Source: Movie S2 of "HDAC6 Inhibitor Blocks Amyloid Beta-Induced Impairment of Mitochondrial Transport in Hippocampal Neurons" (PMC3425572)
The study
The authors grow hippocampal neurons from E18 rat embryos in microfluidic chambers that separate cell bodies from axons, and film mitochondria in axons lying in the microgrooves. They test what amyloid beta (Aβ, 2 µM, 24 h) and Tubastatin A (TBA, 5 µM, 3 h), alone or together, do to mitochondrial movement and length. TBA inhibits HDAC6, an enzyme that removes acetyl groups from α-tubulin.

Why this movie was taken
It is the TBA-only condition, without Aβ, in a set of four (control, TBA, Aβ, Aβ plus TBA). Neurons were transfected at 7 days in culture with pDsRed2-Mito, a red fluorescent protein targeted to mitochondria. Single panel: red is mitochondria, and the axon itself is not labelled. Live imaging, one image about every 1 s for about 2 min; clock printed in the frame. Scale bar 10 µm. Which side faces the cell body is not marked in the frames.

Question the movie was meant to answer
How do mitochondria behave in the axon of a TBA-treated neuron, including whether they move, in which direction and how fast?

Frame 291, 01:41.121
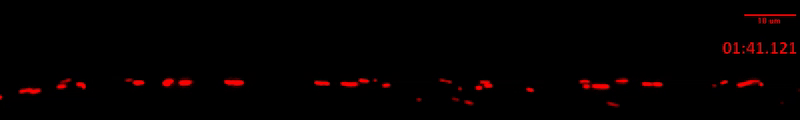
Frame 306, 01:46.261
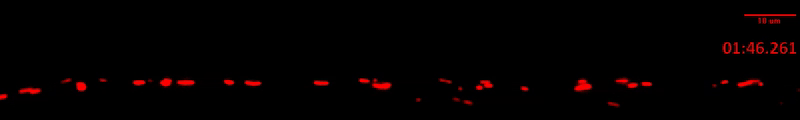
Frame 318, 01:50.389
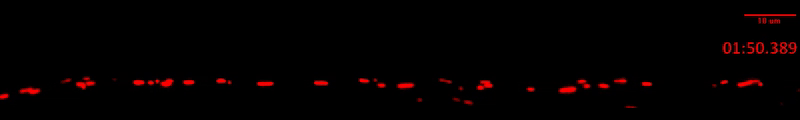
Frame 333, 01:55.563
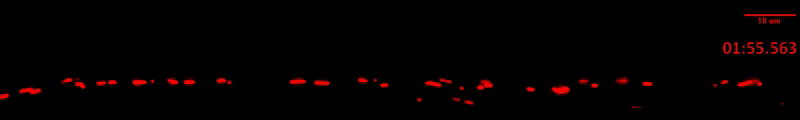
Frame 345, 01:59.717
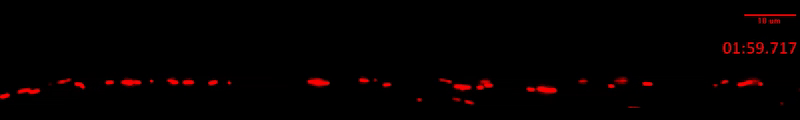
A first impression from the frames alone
A parked mitochondrion is displaced against the runner's direction and appears to relax back. Seen: before the rightward runner overlaps it, this mitochondrion sits at its usual site. When uncovered at about 01:49–01:50 it lies about 1 µm farther left, opposite to the runner's travel. It then seems to return most of the way over about 5–10 s. The notes record the offset but not the return. Inference: simple dragging would move it the other way, so reaction force on a shared or sliding microtubule, a brief run of its own motors, or shape change could explain it. A return to the original place would suggest an elastic tether or a fixed docking site.

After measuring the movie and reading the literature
Parked mitochondrion steps aside and comes back
One parked mitochondrion in a nerve fibre shifted about one micrometre backwards while a larger one passed and crept back to its spot within about ten seconds; this happened in 1 of 51 passages, and another mitochondrion in the same movie jumped as far and returned with nothing passing it, so a push or spring-like recoil is not shown.

The cause cannot be tested here: microtubules, motors and membrane contacts are not labelled. What is seen is one event, in 1 of 51 directed crossings.

The event is real. A short parked mitochondrion sits at x about 386 px until a long one runs over it from the left. Its right edge is still in place at frame 306; when the two separate at frame 315 it is 5.3 px (1.0 µm) to the left, opposite to the runner's travel. A black gap soon separates the bodies, and the parked one keeps its width, brightness and lateral position, so this is not poor separation and very unlikely a swap. The field did not drift. It stays left about two seconds, then moves right at about 0.13 µm/s and is back by frame 342. The return, which the first reader was unsure of, is complete.

The mechanical reading is weaker. A recoil should start fast and slow down; this return holds and then ramps, in a single trace. If reaction force were general, passed mitochondria should shift backwards. Over four movies the median shift was 0.14 px along travel, 19 of 51 went against it, and only this one exceeded 3 px. The same mitochondrion was passed twice before without a comparable shift.

A passer is not required. At frame 306 a parked mitochondrion 28 µm away jumped 6 px left with nothing overlapping it and was back by frame 312. The focal one made a 2.6 px single-exposure excursion at frame 252. Shifts above 3 px followed 2 of 72 overlaps and 25 of 1012 sham intervals, the latter inflated by some tracking switches.

One measurement speaks against coincidence. A full-size isolated jump that also returned was seen once in 5,159 mitochondrion-exposures, which predicts far fewer than one chance match, and it lasted about two seconds, not nine. I therefore hold an independent excursion at only about 50%, leaving 15% for a run triggered by the passage and about 12% each for microtubule reaction and transient contact. Elastic recoil is least likely of the mechanical ideas.

The paper measures velocity, motility and length; its text and Figure 3 do not address this. Figures 1, 2 and 4 were not viewed. The nearest paper opened, PMC6579510, describes stationary mitochondria slowing passers, not being displaced. What remains is one well-measured case of short-range motion; no drug effect can be claimed. Microtubule imaging and two-colour mitochondria at higher frame rate, over many crossings, would decide.

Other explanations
1. Passage triggers a run of the parked body's own motors, then a return: about 15%. For: timing within about 3 s, rarity of full-size spontaneous returns. Against: 1 of 51 crossings.
2. Reaction force on a shared or sliding microtubule: about 12%. For: sign; movement falls between frames 306 and 315. Against: no consistent sign in 51 crossings; the same runner left x=365 at +1.4 px and x=446 at +0.36 px, along its travel. Microtubules unlabelled, untested.
3. Transient contact or kiss-and-run fusion, then separation: about 12%. For: the outline at frame 312 suggests most of the shift came as the pair separated. Against: size and signal of both bodies similar across separation. Saturation and one colour prevent a real test.
4. Passive elastic tether relaxing: about 5%. Against: a push would go right; return holds then ramps. A tether that only sets the end point is not excluded.
5. Segmentation artefact, identity swap: about 4%. Against: black gap, same width, signal and y; a swap while hidden cannot be wholly excluded.
6. Stage drift or splice: <2%.

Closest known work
Nearest opened: PMC6579510 (passages; zebrafish axons). Same: moving mitochondria meeting stationary ones. Differs: the passing one pauses or slows; the passages read do not report the stationary one moving.
PMC4705540 (passages; fly larval axons). Same: passing and stationary mitochondria interact, including transient fusion. Differs: judged by size change and photobleaching recovery, no displacement and return in the passages read.
PMC6823667 (passages): crowding review; stationary cargo impedes moving cargo.
PMC4695265: could not be opened; title known from a check, cargos slow when crossing stationary organelles.
PMC3823856: abstract opening only; docked mitochondria as markers of microtubule translocation.
Left as new: one measured out-and-return of a parked mitochondrion during a passage. That parked axonal mitochondria make short movements is established knowledge, not a citation found here.

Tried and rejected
Rejected: drift, repeated frames, incomplete separation, identity swap by width, signal and y. Not favoured: exponential relaxation; a consistent opposite sign (rightward runners n=17, median +0.36 px; leftward n=34, median -0.09 px; along-travel mean +0.21 px, Wilcoxon p=0.04 uncorrected, if anything with travel and well below a pixel). The crossing measurement recovers the focal event (-4.6 px), so finding no second one is informative. Limits: thresholds and the >3 px cut were chosen after seeing the event; 21 further overlaps had no clear direction; the tracker can switch between neighbours, so sham and excursion counts are approximate and two returning flags (x=715, S1 x=108) lie 4 px from a neighbour. The x=530 jump was checked by eye. A first profile used the wrong rows and was redone.

